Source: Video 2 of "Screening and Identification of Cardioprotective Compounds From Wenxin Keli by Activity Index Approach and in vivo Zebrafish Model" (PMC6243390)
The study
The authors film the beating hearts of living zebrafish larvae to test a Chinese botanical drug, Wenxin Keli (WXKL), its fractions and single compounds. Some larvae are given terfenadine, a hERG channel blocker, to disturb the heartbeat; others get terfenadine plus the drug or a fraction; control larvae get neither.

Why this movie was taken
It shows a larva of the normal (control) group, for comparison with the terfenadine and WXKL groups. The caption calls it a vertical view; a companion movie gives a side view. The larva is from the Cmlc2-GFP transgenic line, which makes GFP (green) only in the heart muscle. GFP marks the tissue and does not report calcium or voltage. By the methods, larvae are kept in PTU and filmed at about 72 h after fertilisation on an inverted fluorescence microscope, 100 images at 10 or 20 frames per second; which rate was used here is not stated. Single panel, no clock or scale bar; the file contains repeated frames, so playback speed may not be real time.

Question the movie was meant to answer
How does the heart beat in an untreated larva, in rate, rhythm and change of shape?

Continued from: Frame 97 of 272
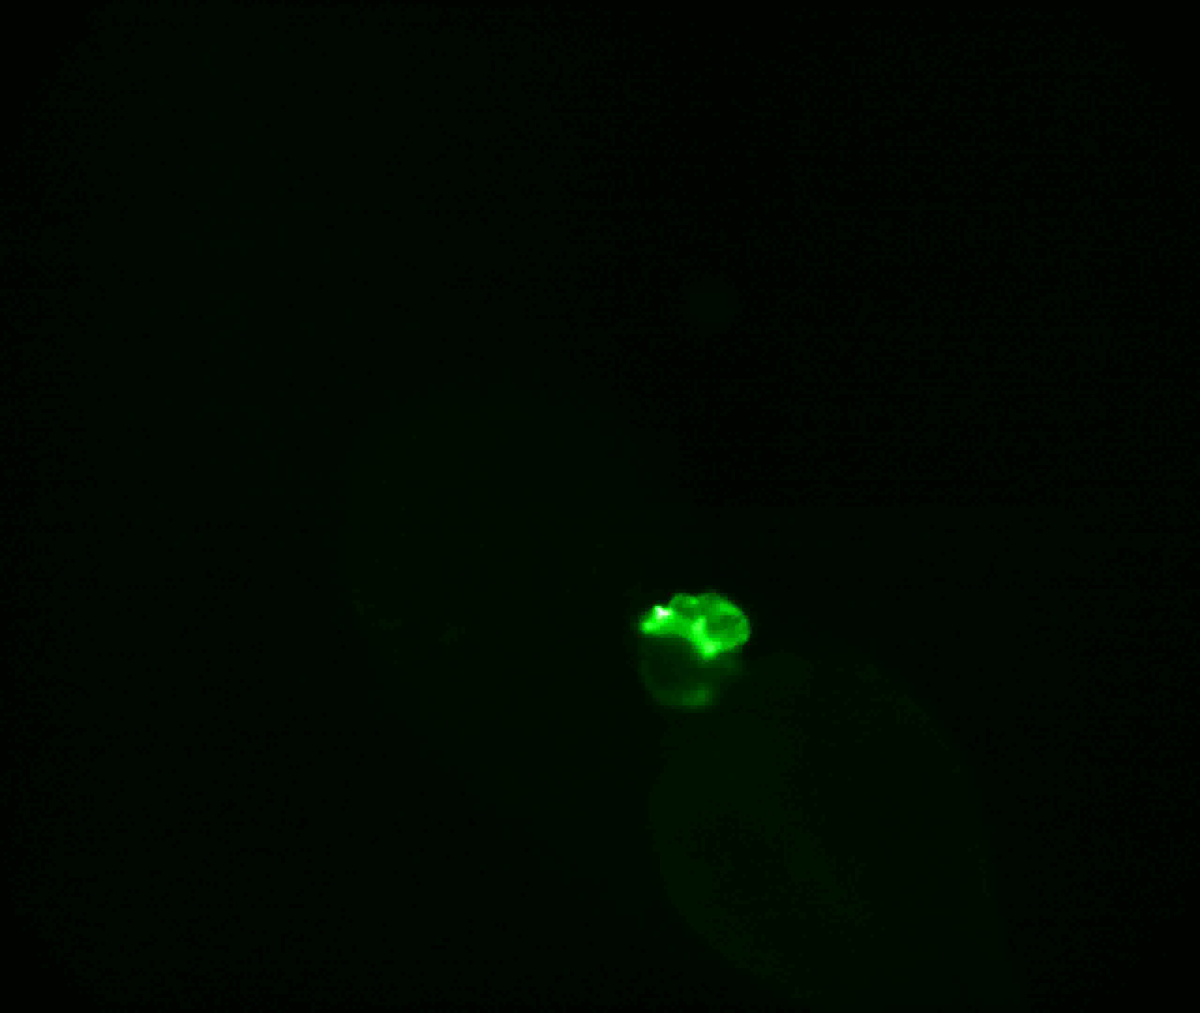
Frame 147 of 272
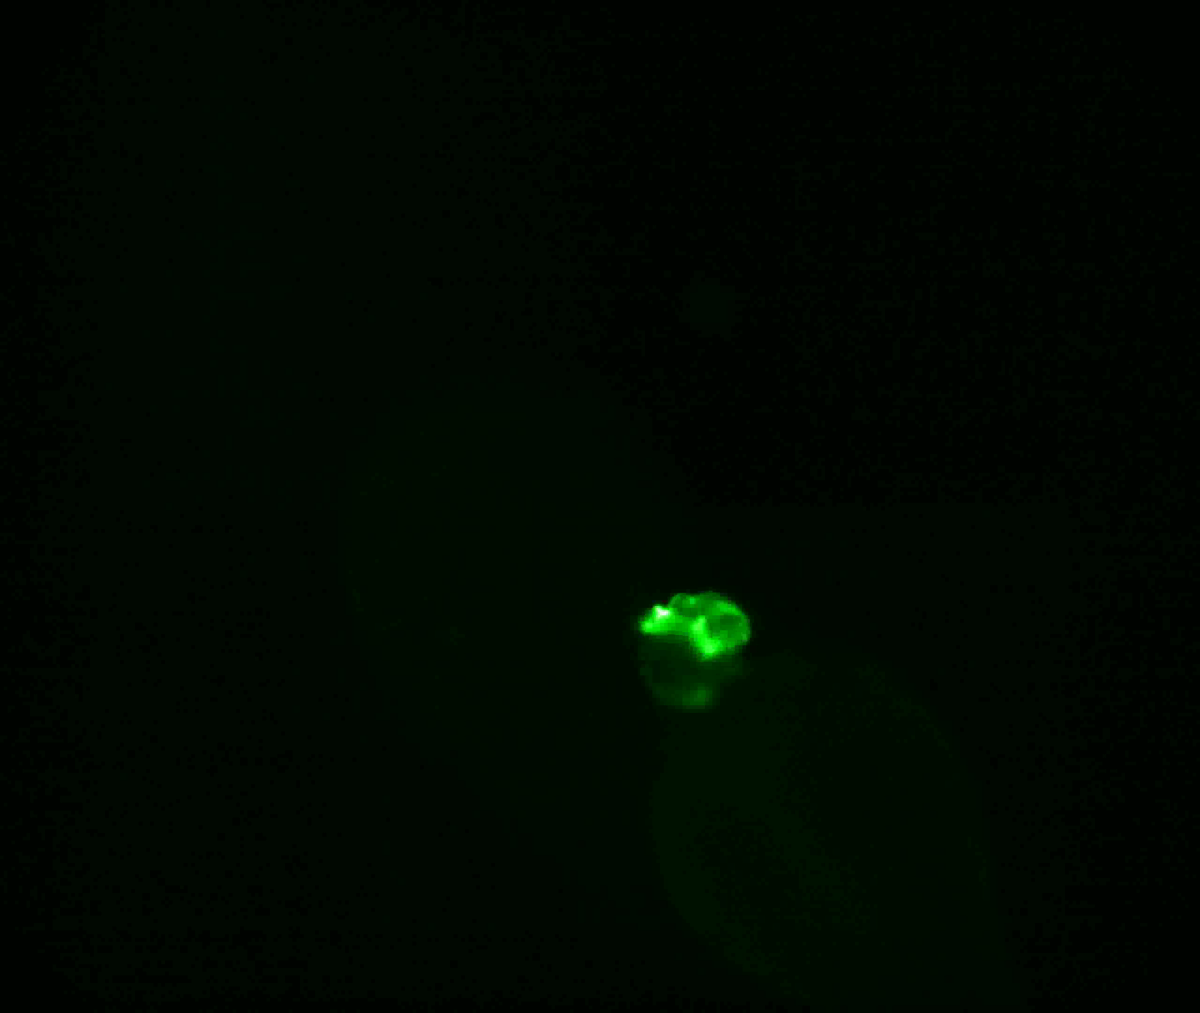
The heart holds the same working state fifty file frames later, with the ventricle just past the end of ejection beside a full atrium. In the latest cycle the atrium draws in as the ventricle swells toward the yolk. The ventricle then narrows more gradually to almost the same outline as at frame 97, while the atrium widens again. Its wall is slightly less dense than at frame 97, so the cardiomyocytes are probably just beginning to relax, as at frame 59. They still shorten and relengthen by similar amounts, which suggests that calcium release and reuptake are repeating reliably from beat to beat.

The chambers contract once each in alternation through all five beats since frame 97, with no extra atrial beat and no ventricular beat dropped. Five beats in fifty file frames strengthen the case for a steady pacemaker. The quick filling and slower emptying also repeat, although only three or four different images sample each beat.

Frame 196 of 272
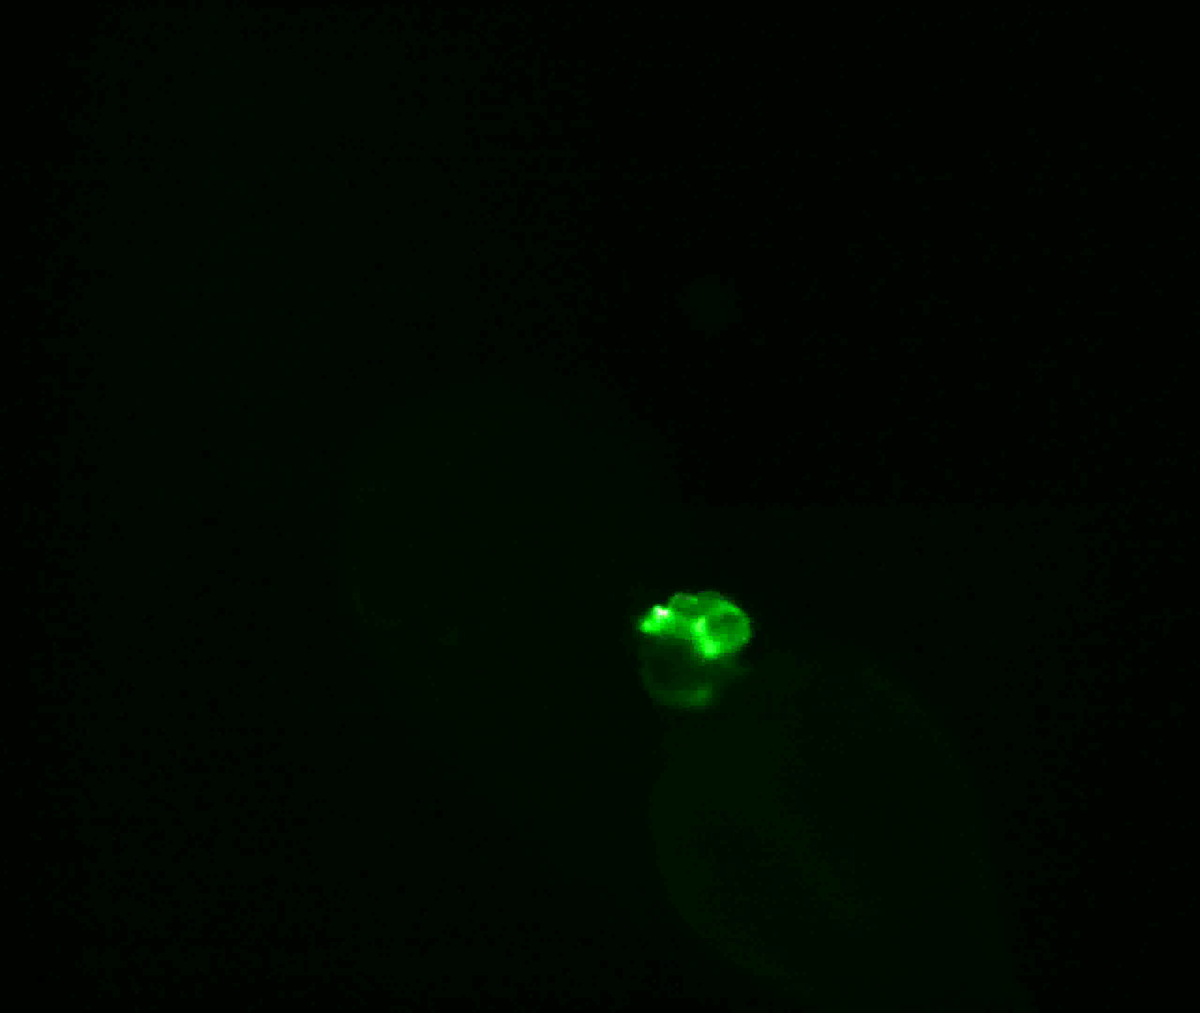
The heart keeps its one-to-one beat through five more cycles, with both chambers still filling and emptying to about the same extent. The ventricle is again small beside a full atrium, a little further into relaxation than at frame 147. Its wall is less dense and its lumen clearer, but its outline has regained less than a tenth of what it lost. The muscle therefore seems to relax before much blood enters.

The latest cycle also shows how the atrium empties. When the ventricle has rounded and regained about a third of its lost area, the far wall of the atrium has already drawn in while its head-side wall has hardly moved; the head-side wall follows as the ventricle becomes full. The atrium may therefore contract from its far side onward, which would fit a wave starting near the venous inflow, where pacemaker cells lie in other zebrafish work [PMC7914448]. Pulling by neighbouring tissue could add to this. Most of the ventricle's swelling accompanies atrial shrinkage, so the atrial push probably supplies most of the filling here.

The ventricle stays large as the atrium begins to widen, then shortens to near its smallest outline. Across the beats followed so far, filling is quicker than emptying. In light-sheet work at this age, blood flow is likewise rapid in diastole and slower in systole [PMC8284633].

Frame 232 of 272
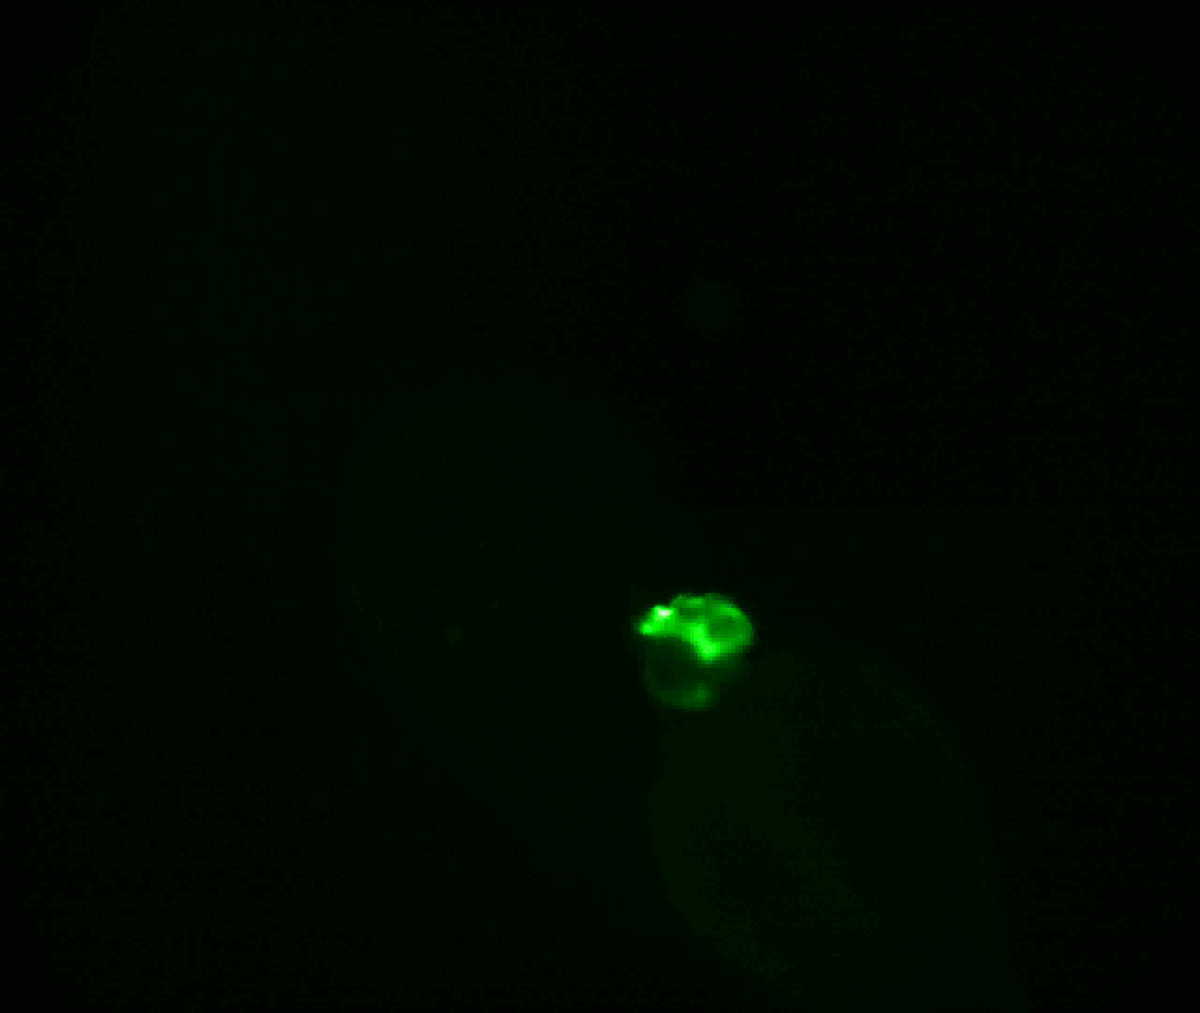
The heart is caught late in ventricular ejection, and its beat is otherwise unchanged after four more one-to-one cycles. The ventricle has completed about 85% of its shortening, with its main lumen narrowed and wall thickened, while the atrium has regained about four fifths of its area. The ventricular cardiomyocytes are therefore probably still activated, shortly before hERG-type current ends their action potential.

In the latest cycle the ventricle reaches nearly the same small outline as in earlier beats. It then rounds and widens partway as the atrium's far wall begins to draw in, and swells fully once the rest of the atrium contracts. The same far-side-first order recurs here as in the previous interval. Unchanged chamber sizes and one contraction per chamber in every beat since frame 196 suggest that calcium handling and atrioventricular conduction are holding up.

The fall from full to nearly empty spans a single step between different images, so this beat alone cannot time ejection or show a pause before it.

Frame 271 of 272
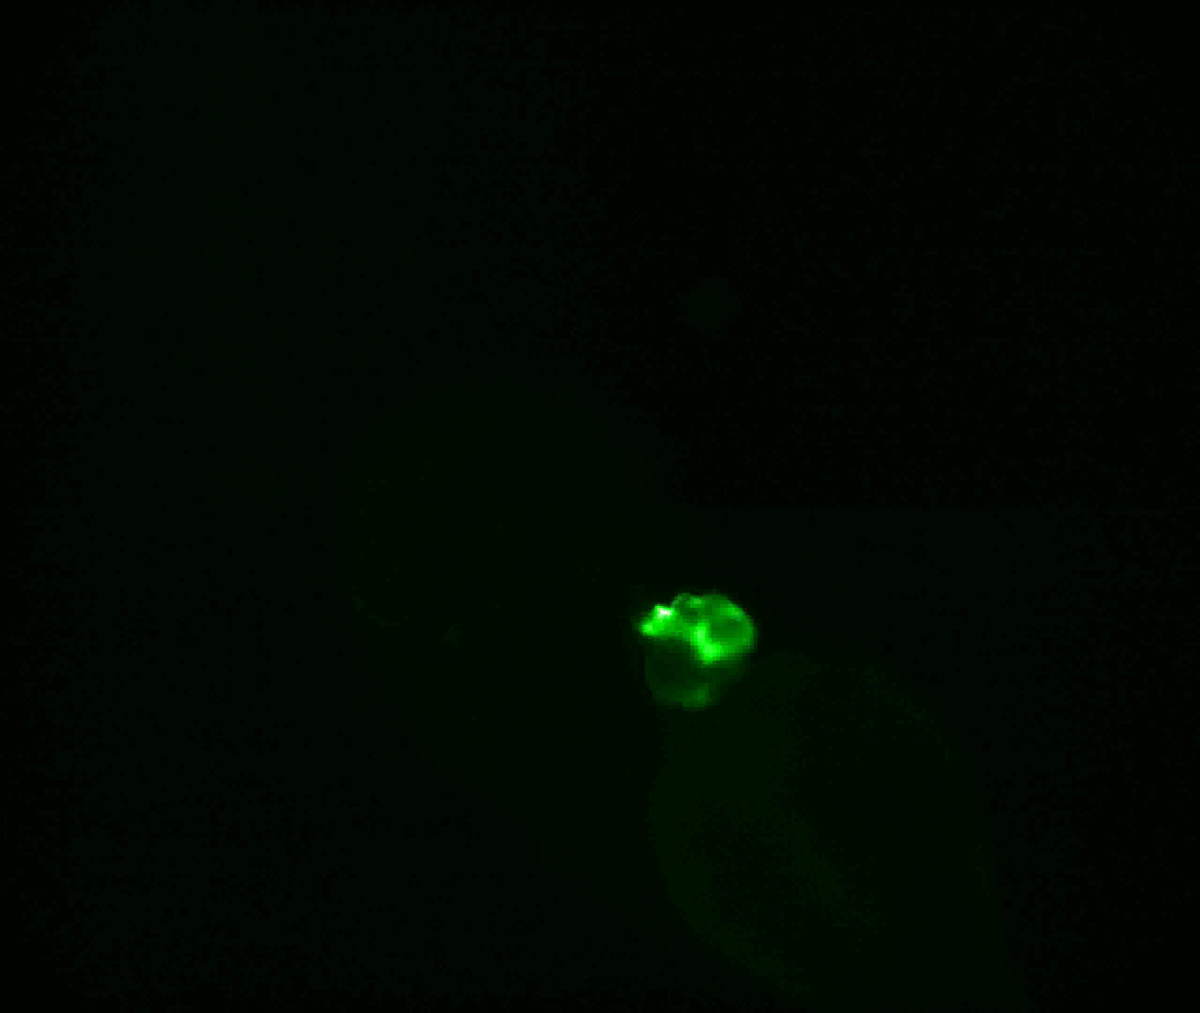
The heart ends the movie beating as it began, with the ventricle about three quarters through ejection and the atrium mostly refilled. In this last cycle the ventricle shortens from full, then clears a round lumen at nearly its smallest outline beside a broad atrium, so its muscle probably relaxes before much blood enters. The atrium then draws in, the ventricle swells fully and ejection follows. The ventricle is slightly larger than at frame 232, so it is a little earlier in ejection, not weaker. The whole heart shifts slightly headward between frames 235 and 249 and returns, probably because the larva moved, and the beat is not disturbed.

Four one-to-one beats in 39 file frames again give a cycle of just under ten, consistent with steady pacing.

The file holds 100 different images and about 28 beats, so a beat spans about 3.55 images. That gives about 169 beats per minute at 10 frames per second, versus an unlikely 338 at 20. A rate of 170 ± 9 has been measured in other larvae at 3 days [PMC8533351], so 10 frames per second is the better guess.

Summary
A looped two-chambered larval heart beats with the atrium and ventricle alternating, and it keeps doing so from frame 1 to frame 271. Excitation presumably starts at the venous inflow. The atrium draws in and the ventricle swells (frame 4), the ventricle shortens while the atrium refills (frame 7) and reaches its smallest size (frame 9), then it relaxes and refills (frame 12). This order fits conduction through the atrioventricular canal, sarcomere shortening, then repolarisation, partly by hERG-type current, although Cmlc2-GFP shows only where the muscle is.

The file holds 100 different images, each shown two or three times. Followed through all of them, the ventricle fills 28 times and each filling coincides with one atrial contraction. Its smallest and largest outlines stay within about 2% from start to end, so neither chamber tires or dilates. Frames 9 and 97 are at end-systole, frames 59, 147 and 196 in early relaxation, and frames 232 and 271 late in ejection.

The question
The movie answers this well for rhythm and shape, and conditionally for rate. Rhythm is regular and one-to-one: no beat is dropped or added. Groups of about three beats stay within about 2% of a cycle of a steady pace that quickens only slightly. Shape change: the ventricular outline shrinks by about a quarter to 29%, depending on where its edge is drawn, while the visible atrium shrinks by about 37%. These are flat projections, so ejection fraction is not known. Combining all beats, the ventricle fills in about 0.21 of a cycle and empties in about 0.36. Rate: 28.2 beats in 100 images is about 169 per minute at 10 frames per second, or an unlikely 338 at 20; other larvae at 3 days beat at 170 ± 9 [PMC8533351]. No treated larva appears here. In the companion WXKL movie the atrium cycles about 23 times per file but the ventricular outer wall about 11 to 12, a two-to-one pattern that this control lacks; the companion terfenadine movie has only about 10 atrial cycles.

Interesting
1. The far wall of the atrium draws in about 0.15 of a cycle before its head-side wall, in beat after beat. A contraction wave starting near the venous inflow would do this, but tethering or pull from the moving ventricle could contribute. Voltage or calcium imaging of the atrium would separate them.

2. The muscle between the chambers shifts toward the atrium as the ventricle fills and back as it ejects. This may act as a piston that helps draw venous blood into the atrium. The motion is certain, the suction a guess. Tracking red cells at the inflow, with ventricular contraction blocked or intact, would test it.

3. The head-side end of the ventricle moves about a quarter as far as its yolk-side wall. Outflow tethering is likely, but stronger contraction near the apex, seen by light-sheet imaging at this age [PMC8284633], or motion along the viewing axis is possible. Strain maps with calcium imaging would decide.

4. Beats alternate between three and four images. Sampling a steady beat of about 3.55 images produces this, so true variability is not shown. Filming above 100 frames per second would reveal subtle alternation, which matters when judging terfenadine.

